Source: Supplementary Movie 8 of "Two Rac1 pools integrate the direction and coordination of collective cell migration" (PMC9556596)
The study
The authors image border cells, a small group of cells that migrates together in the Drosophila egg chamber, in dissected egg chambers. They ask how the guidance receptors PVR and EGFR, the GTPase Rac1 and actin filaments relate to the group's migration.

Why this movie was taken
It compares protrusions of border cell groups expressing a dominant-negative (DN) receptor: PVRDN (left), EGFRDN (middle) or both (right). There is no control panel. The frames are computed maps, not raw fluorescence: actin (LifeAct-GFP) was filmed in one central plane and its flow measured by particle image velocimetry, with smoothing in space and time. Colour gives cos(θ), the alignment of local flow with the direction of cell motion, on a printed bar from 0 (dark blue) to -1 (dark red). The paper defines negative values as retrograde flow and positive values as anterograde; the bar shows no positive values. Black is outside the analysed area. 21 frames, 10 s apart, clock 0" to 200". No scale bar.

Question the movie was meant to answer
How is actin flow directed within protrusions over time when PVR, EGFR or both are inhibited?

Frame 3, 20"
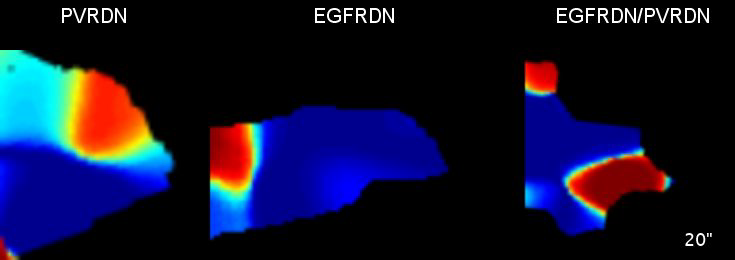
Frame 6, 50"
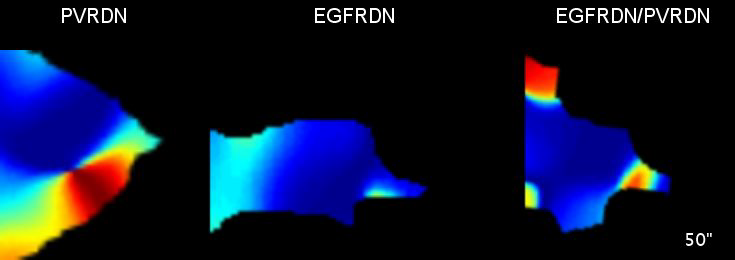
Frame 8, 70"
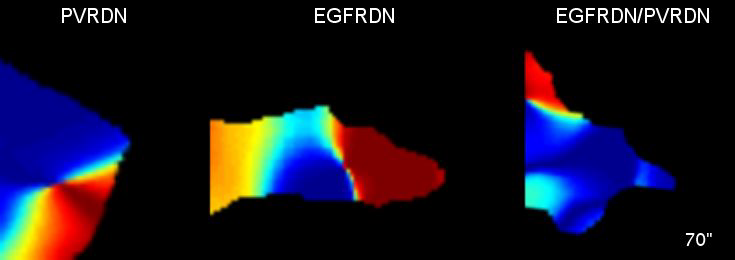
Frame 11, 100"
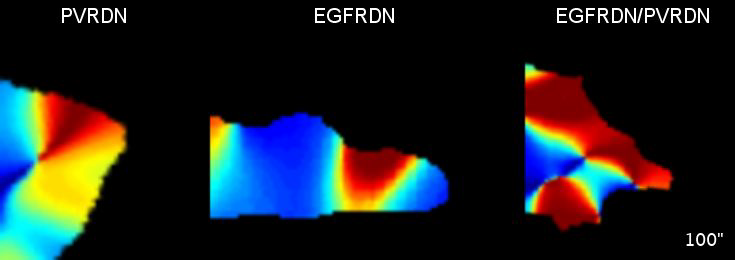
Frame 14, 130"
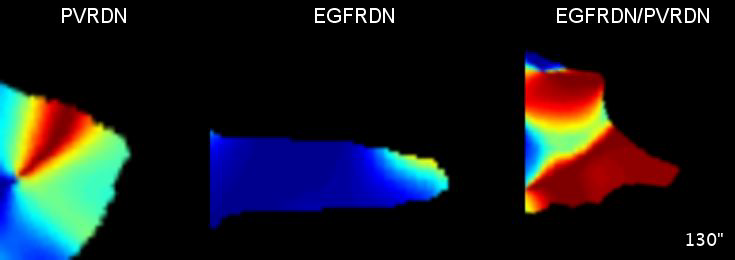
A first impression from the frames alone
A membrane shoulder travels rearward along the flank and marks the divergence boundary behind the new tip. Seen: from about 30" the flank opposite the flatter edge has a shoulder roughly four fifths of the way to the tip. In successive frames the shoulder or bulge lies progressively nearer the base, about a third of the way along by 110-120", and it is gone by 130". At 60-90" the sharp boundary between forward tip flow and rearward shaft flow meets the edge at or very near this shoulder. The notes record only that a bulge flattened. Inference: the old broad front may be carried back with the rearward-moving network while a narrower tip extends beyond it, so the protrusion is renewed from its end and its shaft thins. The outline would then be a readout of rearward transport independent of the map, and it supports reading the printed 0 end as rearward. Alternatives are a retracting side protrusion, sliding past a nurse cell contact, or a mask artefact.

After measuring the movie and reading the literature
A side corner shifts backward behind the tip
On one side of a fly border-cell protrusion with EGFR blocked, the outline's corner lies ever nearer the cell body over 90 seconds while the tip stays roughly in place, and one normal protrusion showed something similar, but we cannot tell whether one feature is carried by actin or an old edge retracts and exposes another bump.

Border cells migrate behind a leading protrusion in which actin mostly streams back towards the cell body while a small tip zone streams forward. The finding asks whether the outline shows the same rearward transport.

First, the limits. This cell's raw images and its local flow speeds for 30-120" are not available, so carriage by actin is untested. The one possible speed comparison, in a WT protrusion, went against passive carriage: the corner moves at about 4.6-6 um/min (indirect scale) while local PIV is at most 3.2 um/min, although smoothing lowers PIV. That WT protrusion also shifts sideways.

What is seen. In the single EGFRDN protrusion of this movie, the main upper corner lies at about 80% of the visible length at 30" and about 35% at 120", and is gone at 130"; the tip stays within 23 px, with a brief 20 px retraction at 50-60". Mean shift is 72 px/min, fast to 70" and slow after. However, the path has two jumps, and a second bump already sits near 300-312 px at 10-50", close to where the corner is found after 70". One travelling corner, or a retracting shoulder that exposes an older bump, both fit.

The boundary claim is narrower than stated. The forward/rearward border meets the corner within 8-16 px in 4 of 10 frames (60-90"); before that there is no tip border, and afterwards it returns towards the tip while the corner lies ever nearer the base.

The colour reading is supported. A Fig. 7d EGFR-DN panel closely resembles the 150" frame, and its arrows point to the base in blue and forward in red; WT Movie 6 agrees. The printed 0 end is rearward in practice.

Recurrence: 2 of 8 protrusions looked at, of which three were measured with the corner detector (EGFRDN and WT Movie 6 positive; Movie 4 not). The WT event (-90 px/min, r = -0.999) means EGFR inhibition is not required, but frequencies cannot be compared.

I favour rearward displacement of an old front with or ahead of the actin, then new tip growth (about 45%), over lobe retraction exposing an older bump (35%), mask or focal-plane effects (12%) and sweep or contact (8%). The source reports the flows, not the corner, in the passages and figures read. The nearest opened paper (PMC2910478) describes older edge structures moving rearward in cultured cells while new ones form. What is left as new is a small description. Raw LifeAct and membrane kymographs of several WT and EGFRDN protrusions would decide it.

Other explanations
1) Retraction of a distal side lobe that exposes an older, nearly stationary bump near 300 px (two features, not one): about 35%. For: bump at 300-312 px already at 10-50", jumps of 33 and 38 px, slow late phase, tip retraction at 50-60". Against: bump not resolved at 60"; the late corner still drifts 317 to 292 px.
2) Mask or single-plane effect: about 12%. For: outline is an Ilastik classification of actin in one plane; in Movie 1 the faint tip fan is only partly followed by the mask. Against: both flanks, ordered sequence, WT recurrence.
3) Drift, sideways sweep, or sliding past a nurse cell: about 8%. Whole-field drift along the axis is excluded by the tip; a neighbour contact is untestable because neighbours are not shown.
4) EGFRDN-specific effect: not supported, as one WT protrusion shows a similar event; no frequency comparison is possible.

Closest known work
Nearest opened: PMC2910478 (passages). Same: older edge structures (lateral filopodia merging into arcs) end in the cell body by rearward transport plus forward cell movement while new ones form. Differs: cultured cells, filopodia/arcs, not a tissue protrusion outline. PMC3914813 (passages): protrusion-retraction cycles with retrograde flow rising before retraction ends, bulges travelling along the edge; a model and review, not border cells. PMC9556596 (source, passages): same flows, no outline corner in the passages read. PMC2535565 and PMC3281045: search openings only, not opened. Five abstract-level searches returned no border-cell paper on this, which is weak evidence of absence. Left as new: only a description of the corner shift in two border-cell protrusions.

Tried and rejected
Using Movie 7 for arrows: its EGFRDN outline is another cell. Using Movie 1 as raw LifeAct for the Movie 6 cell: by eye shapes and timing do not match. Axial drift: rejected by the tip. Corner always on the flow boundary: rejected outside 60-90". EGFRDN specificity: not supported given WT Movie 6. Mask step sizes gave no scale. In Movie 4 the detector hops among several corners, so the absence of steady travel there is weak. The detector was not run on the PVRDN, double-DN, Movie 1, 5 or 7 protrusions. The earlier wording that treated the EGFRDN corner as one continuous feature is withdrawn: the older bump near 300 px speaks against certainty.

